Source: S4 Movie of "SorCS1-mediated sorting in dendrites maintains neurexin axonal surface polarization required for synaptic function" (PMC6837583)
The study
The authors ask how cultured cortical neurons distribute membrane proteins, chiefly the synaptic adhesion molecule neurexin-1α, between axon and dendrites, and what the sorting receptor SorCS1 does in this.

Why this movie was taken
It is a comparison for similar neurexin movies, using another cargo, the transferrin receptor (TfR). A wild-type rat cortical neuron, 9 days in vitro, expresses TfR-SBP-EGFP and a streptavidin-KDEL hook that holds it in the endoplasmic reticulum (ER). Biotin, added 10 min after imaging starts, frees the cargo from the hook synchronously. Cycloheximide in the medium blocks new protein synthesis. One panel shows EGFP in inverted grayscale: darker means more TfR. The axon, identified by live Neurofascin staining of its initial segment (not displayed as a separate colour), is marked "Axon" in red in the first frame. Confocal z-stacks were taken every 5 min for 2.5 h at about 20°C; the printed clock runs from 00:00:00 to 02:30:00. Scale bar 20 µm.

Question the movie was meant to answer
After biotin is added, does the TfR signal change, when, and in which parts of the neuron?

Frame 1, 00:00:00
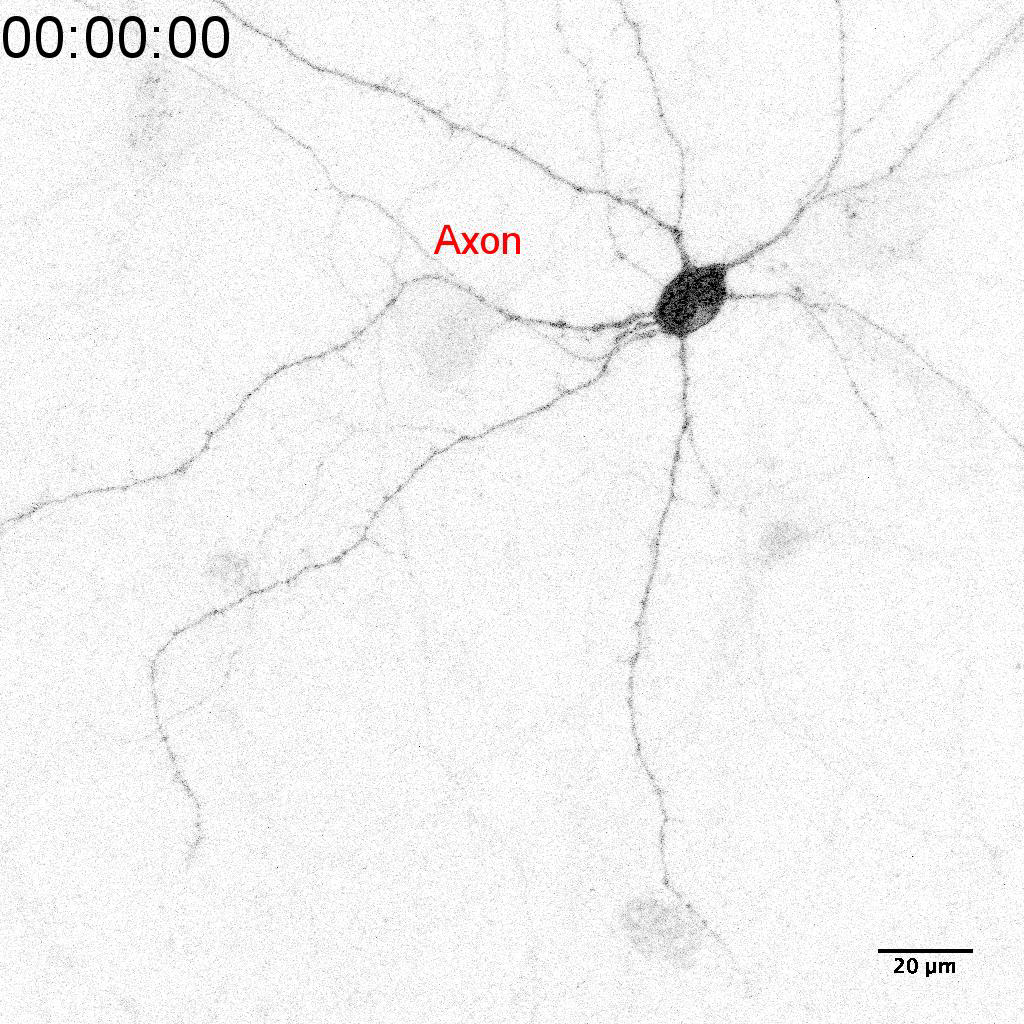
This cortical neuron holds its transferrin receptor (TfR) in the ER before release. Streptavidin-KDEL grips the SBP tag, so the TfR already made is stored in a network that runs from the soma into the neurites. The receptor signal fits this: it packs the soma, apart from a paler patch that is probably the nucleus, and continues as a fairly smooth, weakening trace far along the processes, as expected of ER that thins with distance. Small dark spots along the processes could be local ER swellings or a little cargo that has escaped the hook; one frame cannot tell.

Biotin, due at 10 min, will compete for streptavidin and free the cargo as one wave. With cycloheximide blocking synthesis, later changes should mainly reflect movement or loss of this existing pool. In other work, TfR passes from ER through Golgi into carriers that favour dendrites, its cytoplasmic tail engaging the AP-1 adaptor, while carriers entering the axon are largely stopped near the initial segment. That makes TfR a somatodendritic reference for neurexin-1α.

Signal in the process beside the axon label is therefore not evidence of axonal delivery; it is probably retained ER cargo. The test is whether mobile carriers appear after biotin, and in which neurites.

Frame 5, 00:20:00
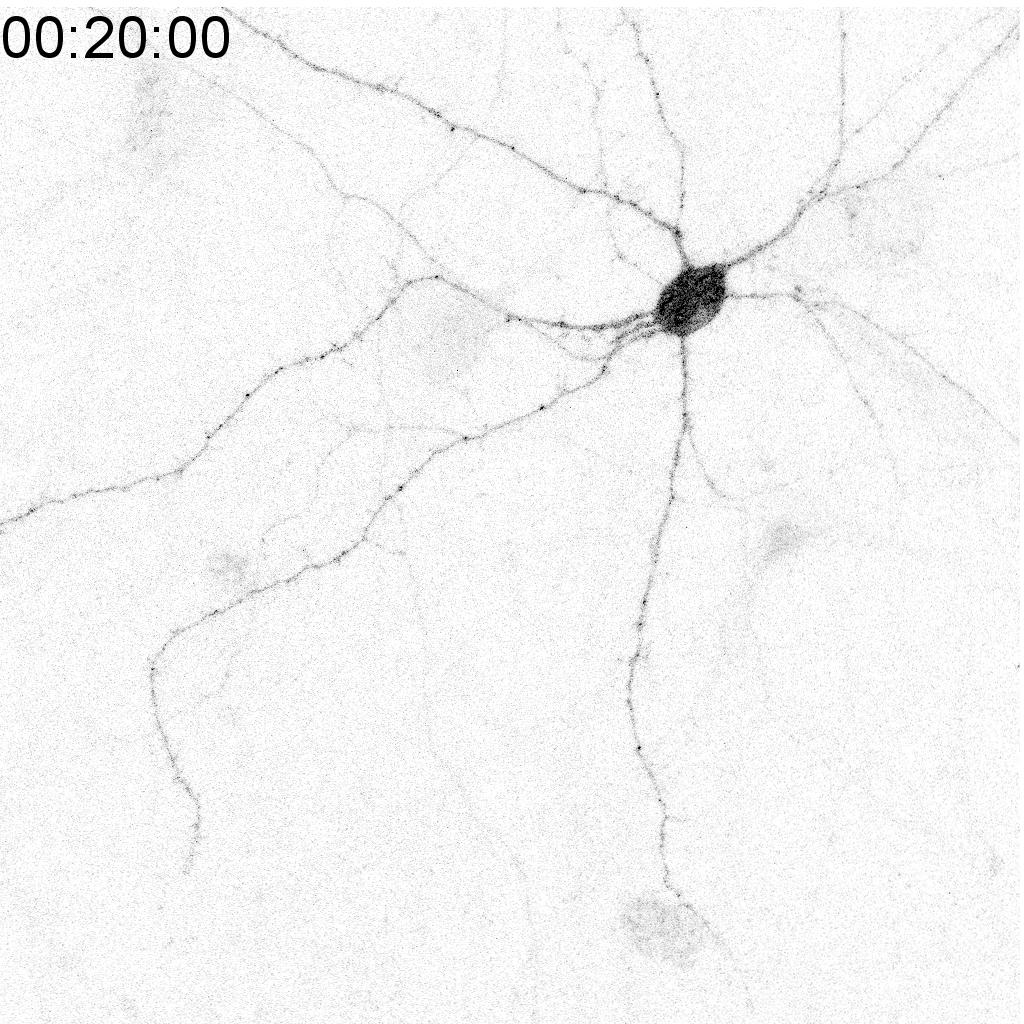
Biotin has begun to free the receptor. The dendrites answer first by gathering TfR into discrete spots. Before biotin, and still at 15 min, TfR stays mostly smooth along the neurites. By 20 min, sharp puncta stud several dendrites, some roughly 90-100 µm from the soma, while the continuous trace between them persists, so much cargo probably remains in the ER.

Puncta appearing at many distances within one 5-min interval suggest local assembly, probably at dendritic ER exit sites and nearby ER-Golgi intermediates. Carriers from the somatic Golgi could cover that distance by motor transport, but cargo would first have to cross the Golgi, which is slow at 20°C. Five-minute sampling cannot show whether the spots move.

The soma stays densely filled, with no distinct Golgi concentration yet. Near the axon label, the thin, faint process, probably the axon, gains no clear puncta, whereas the thicker neighbouring neurite does. This early bias may simply reflect where cargo-loaded ER and exit sites lie, not yet polarized sorting.

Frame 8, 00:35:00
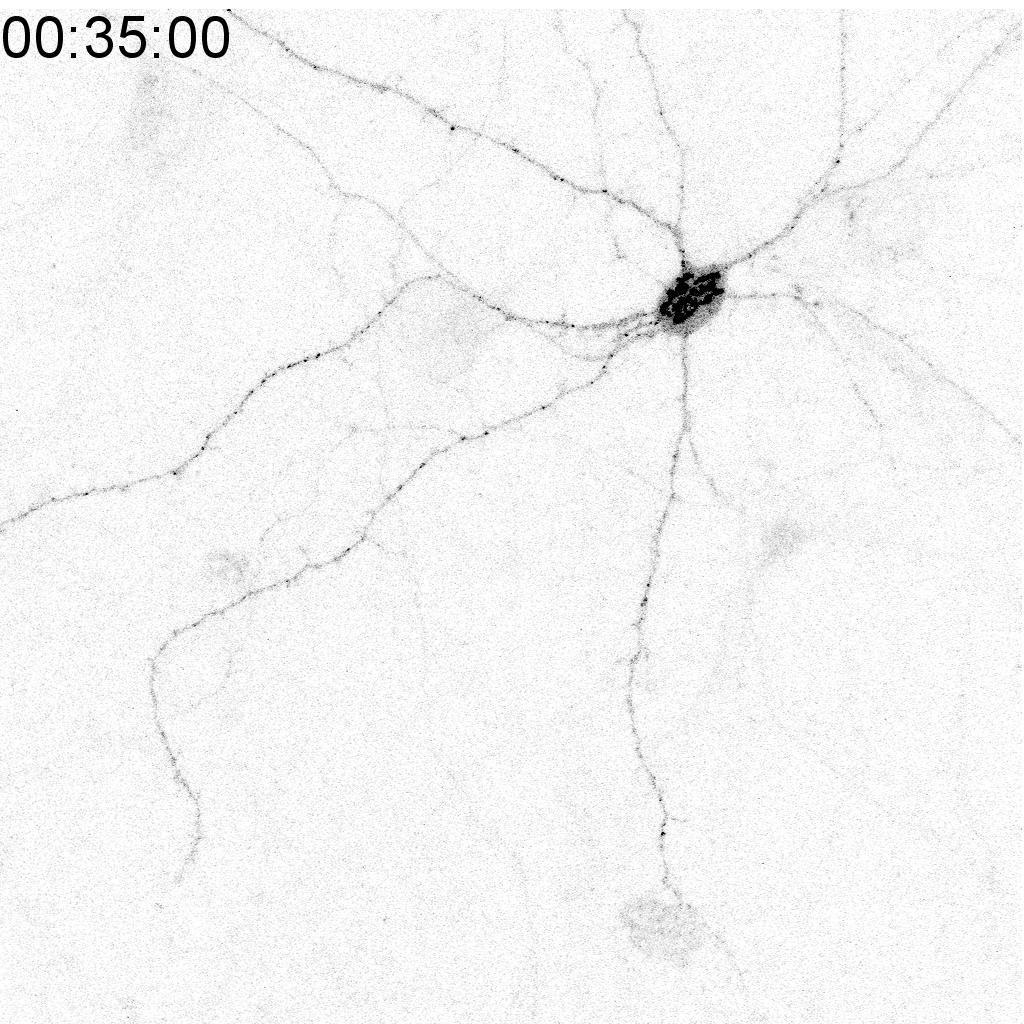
The soma is now moving its released TfR from the ER into what is almost certainly the Golgi. At 20 min the receptor still filled the soma fairly evenly. By 25 min it begins to gather into dark clumps, and by 35 min these form a sharp, convoluted ribbon-like cluster while the surrounding cytoplasm pales. Concentration and clearing together indicate transfer of the existing pool, since cycloheximide blocks new synthesis. The clumps look saturated, so their darkness cannot measure how much has arrived.

In the dendrites, the continuous trace weakens modestly while puncta persist, in a pattern that differs from frame to frame. ER cargo is probably leaving through local exit sites, with some ER-to-Golgi carriers perhaps travelling to the soma, although bleaching could add to the fading. Changing positions fit either moving carriers or spots forming and dissolving.

The probable axon still shows no clear puncta. With most somatic cargo apparently only reaching the Golgi, this does not yet test post-Golgi sorting.

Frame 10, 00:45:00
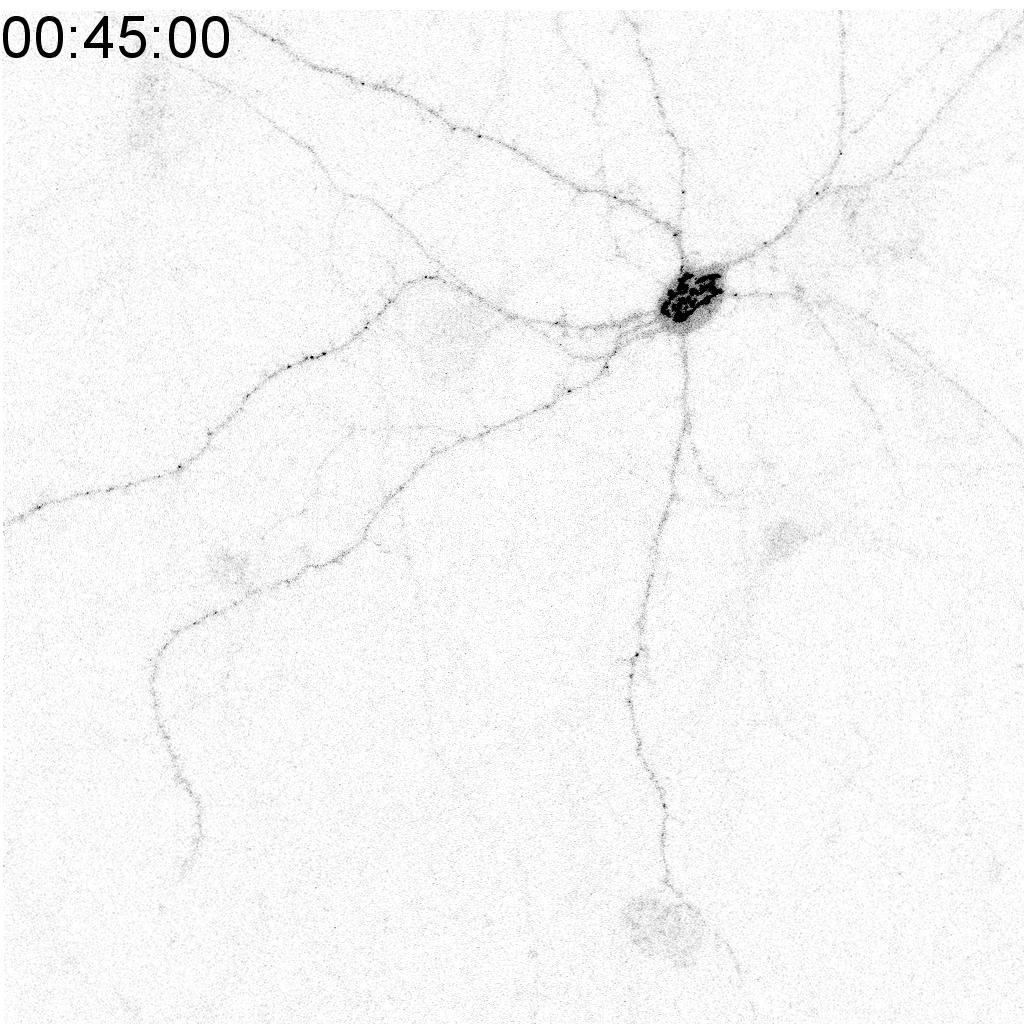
The soma keeps concentrating TfR in its Golgi while the ER pool drains. Between 35 and 45 min the convoluted clumps stay dark and become somewhat more sharply separated as the cytoplasm around them pales slightly. The Golgi change is now modest, so the fast phase of gathering seems to be over, although saturation could hide further filling.

In the dendrites, the continuous trace fades further, most strongly within about 25 µm of the soma, and leaves fewer, more isolated puncta. That fits continued exit of ER cargo. Faint neighbouring cells dim by only a few percent over the same 10 min, so weaker detection explains a small part of the fading. Most spots do not recur in the same place from one frame to the next, but the long dendrite keeps a small cluster about 80-87 µm from the soma throughout. This may be a lasting exit site or ER-Golgi intermediate compartment, where cargo pauses.

A few puncta lie in neurites close to the soma. They could be first post-Golgi carriers or ER-derived carriers still heading inward; direction cannot be read at this sampling. No obvious outward wave has begun, and the thin, faint processes, probably including the axon, show no clear build-up.

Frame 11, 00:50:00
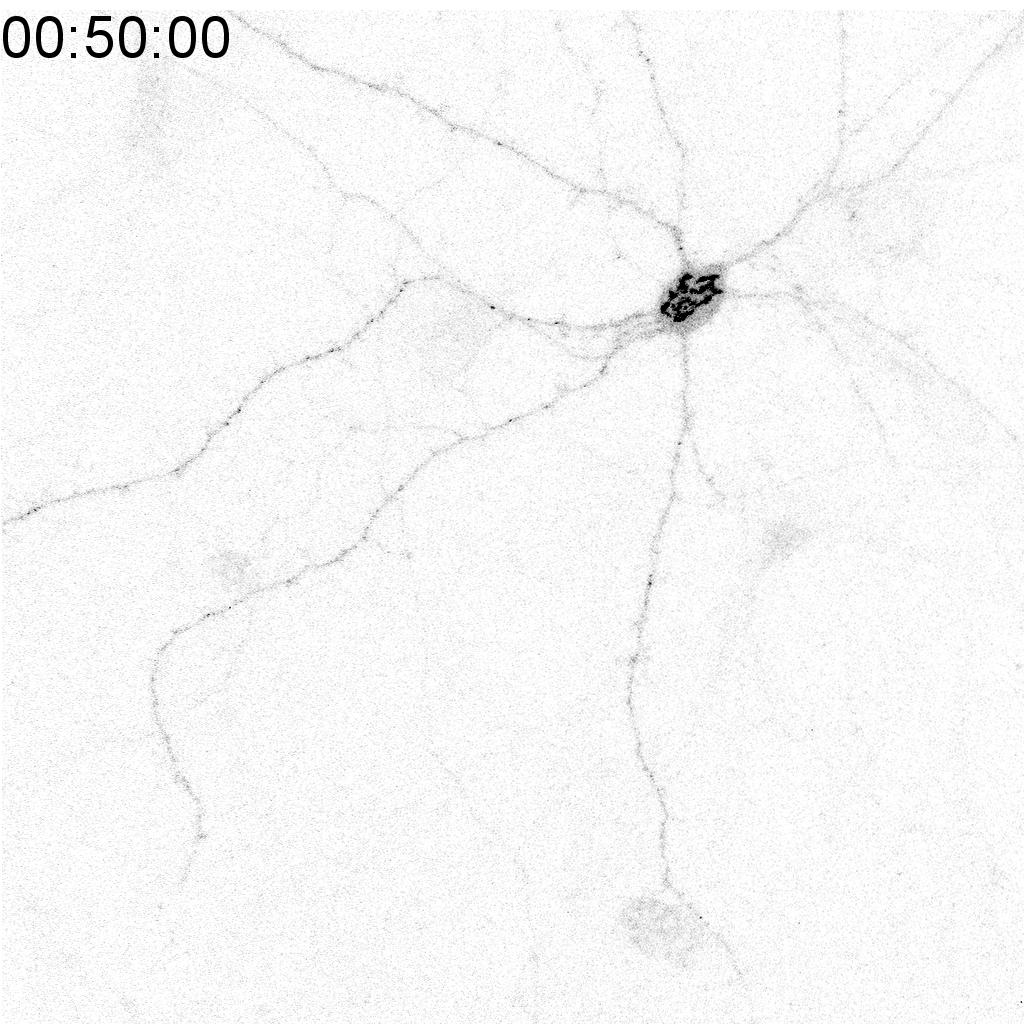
The neuron holds most of its visible TfR in the somatic Golgi and keeps local carriers in its dendrites, with no real change of phase since 45 min. The whole arbor looks paler and the Golgi clumps slimmer, but neighbouring cells lose about a fifth of their own faint signal in the same 5 min. Weaker detection, and not cargo leaving or a lull in traffic, is the main cause.

Measured against those neighbours, the somatic cytoplasm has stopped falling, so the fast draining of the somatic ER is probably over. The main dendrites together carry about as many puncta as 5 min earlier, mostly at new sites, including one strong spot about 35 µm along the long dendrite, which was smooth there before. This turnover favours short-lived or mobile carriers, though their direction is unknown. The cluster farther out in that dendrite, which I suggested might be a lasting exit site or intermediate compartment, has largely dispersed even after allowing for the dimming, so it was more likely a temporary gathering of cargo.

The thin processes, probably including the axon, gain no puncta. With no outward wave from the Golgi yet, this remains uninformative about axonal exclusion.

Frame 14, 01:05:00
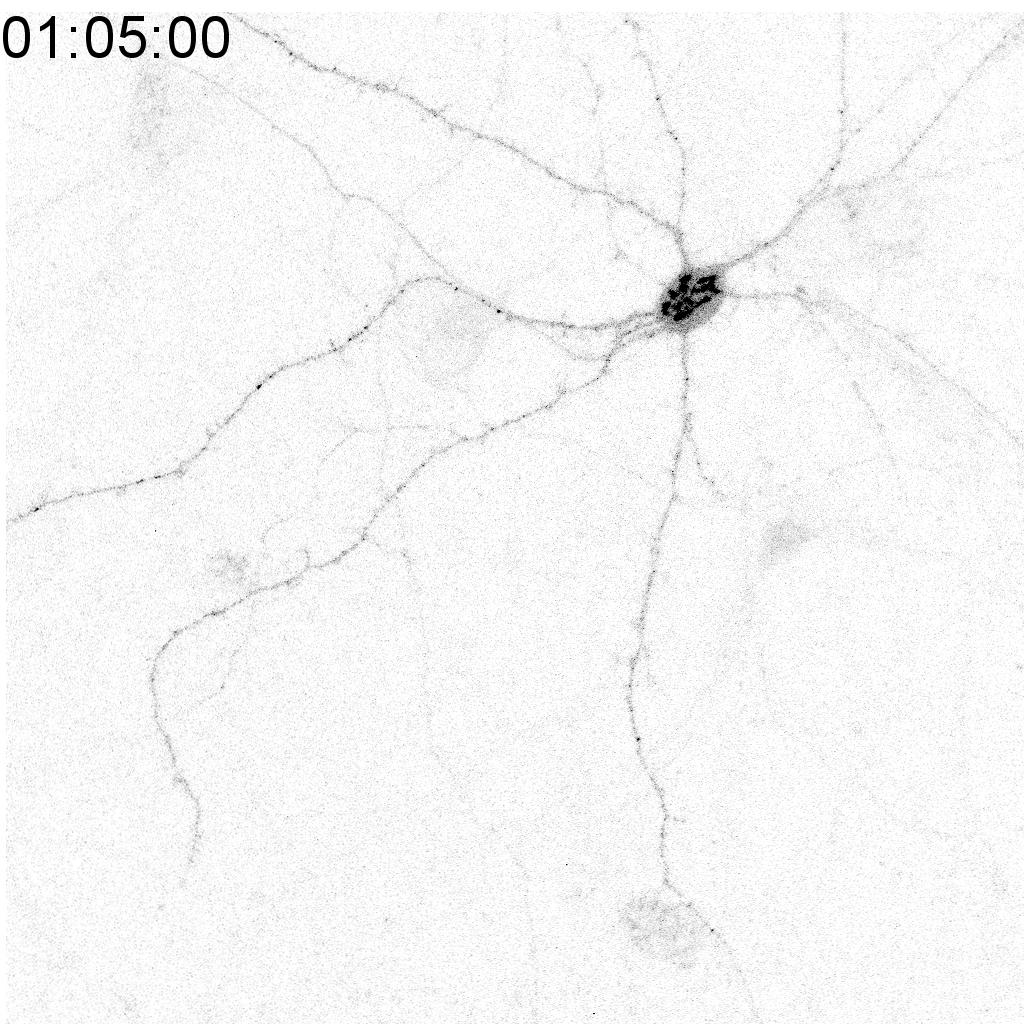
The neuron has not measurably begun a new step: its TfR stays largely in the Golgi, with local carriers in the dendrites. Between 50 and 65 min the somatic cytoplasm, the dendrites and their short protrusions all become darker, but neighbouring cells recover by about 30% at the same time. Relative to them, the soma and most proximal dendrites hold about the same signal, so this darkening is mostly recovered detection and does not show export to plasma membrane or endosomes. The Golgi stays saturated and convoluted; its apparent regrowth since 50 min has the same cause.

Most dendritic puncta still change place, with bright ones now as far as about 95 and 150 µm along the long dendrite. One spot, however, remains about 34-38 µm along that dendrite through all 15 min. Not all puncta are therefore short-lived or mobile, as I favoured at 50 min; this one may be a paused carrier, an ER-Golgi intermediate compartment or an endosome.

Some thin, axon-like processes also become traceable again, without accumulating puncta. Neither axonal entry nor exclusion is established.

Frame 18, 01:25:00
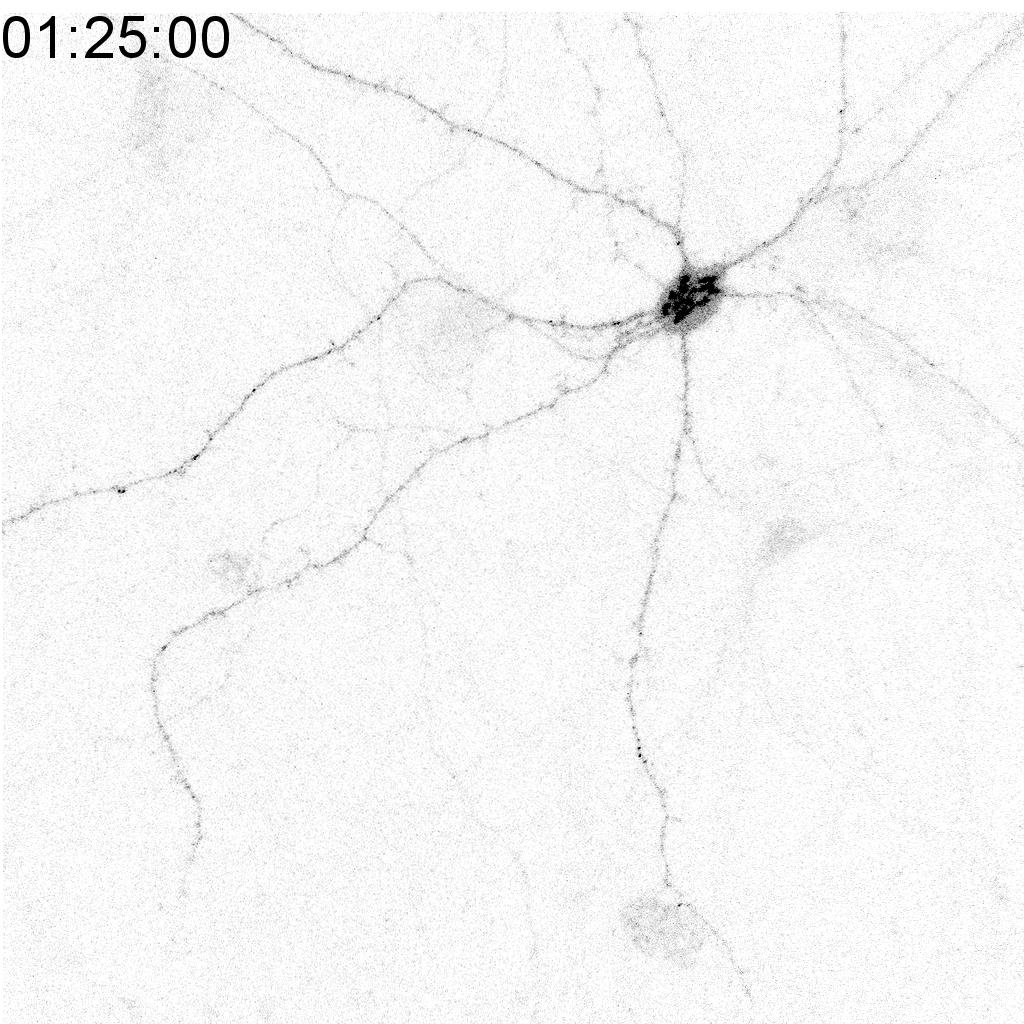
The neuron is probably beginning to add TfR to its proximal dendrites. Between 65 and 85 min the somatic cytoplasm, shafts near the soma and short protrusions gain roughly a tenth in signal, while neighbouring cells stay level, so this gain, unlike the rise at 65 min, is not a change of detection. Receptor spreading into plasma membrane and small carriers or endosomes would explain it. Export from the Golgi would supply it, though at 20°C other dendritic cargo largely stalls in the somatic Golgi and dendritic ER-Golgi intermediates (PMC5624785). The Golgi remains saturated and convoluted, with no visible depletion.

Dendritic puncta behave in more than one way. In the short dendrite above the soma, two spots lie progressively closer to the cell body from frame to frame, at about 1 µm/min, suggesting inward traffic, though 5-min sampling cannot prove they are the same carriers. A site about 83-92 µm along the descending dendrite keeps puncta throughout, perhaps an endosomal or intermediate-compartment cluster. The proximal spot I thought possibly stationary shifts outward by several micrometres and is gone by 85 min, so it was a lingering carrier or compartment.

Thin, possibly axonal processes stay faint without puncta accumulating. This is consistent with dendritic preference, but their identity remains uncertain.

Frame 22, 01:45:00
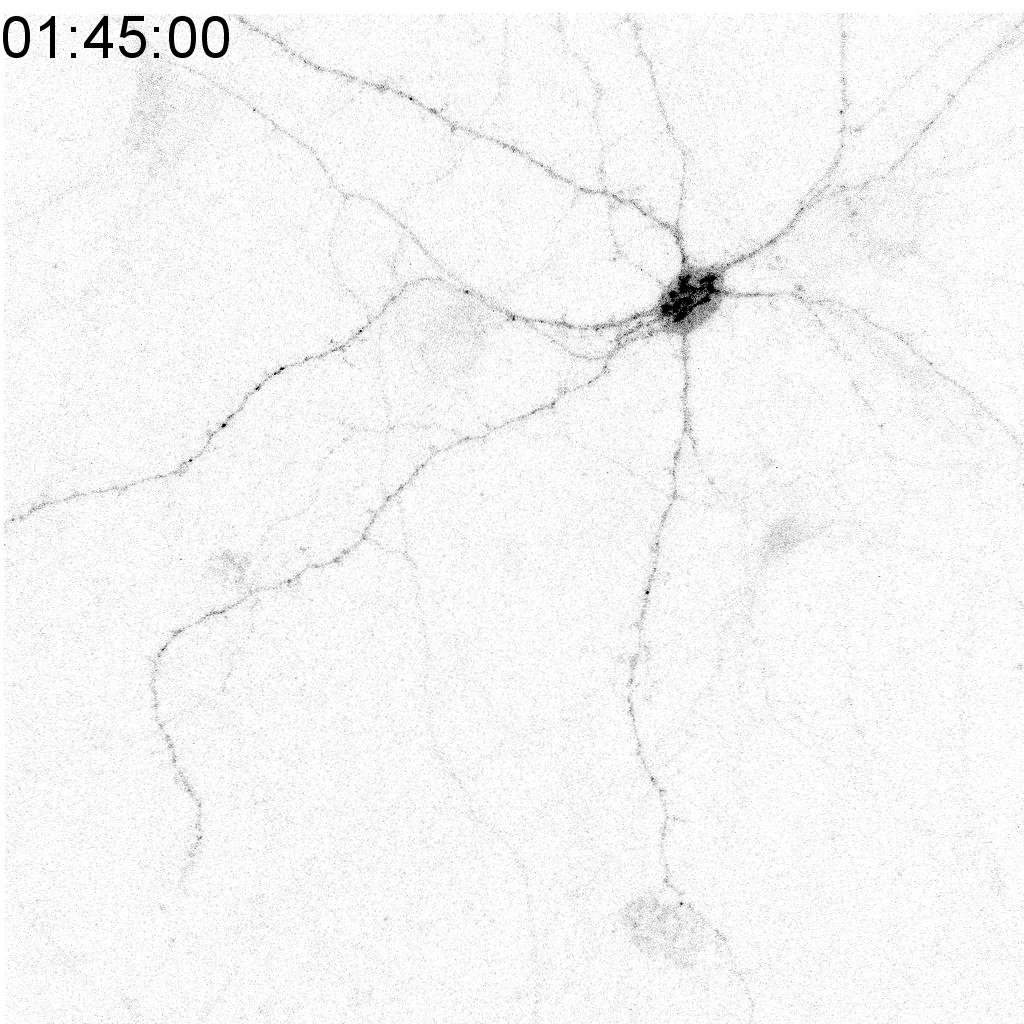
The neuron now seems to be in a slow trafficking phase, with TfR carriers moving within its dendrites while overall cargo distribution changes little. The Golgi stays saturated and convoluted, and the soma and dendritic shafts keep about the same signal. Supply and recycling may therefore be roughly balanced, although small losses from the Golgi remain hidden.

In the descending dendrite, a strong punctum lies closer to the soma at 95, 100 and 105 min, in similar steps of about 7 µm. Five-minute sampling cannot prove one carrier, but the order fits slow net inward transport, about 1.4 µm/min, probably of an endosome or late ER-derived carrier that pauses often. The distal cluster I called lasting at 85 min has dispersed. In the long dendrite to its left, by contrast, puncta remain about 105-109 µm from the soma from 90 to 105 min, perhaps at an endosomal or intermediate-compartment site.

The thin process beside the axon label, which crosses the long dendrite and is probably the axon, now carries one sharp punctum about 110 µm from the soma, the first there to stand clearly above its faint trace. A rare TfR carrier may have entered the axon; a single spot in a single frame does not show delivery.

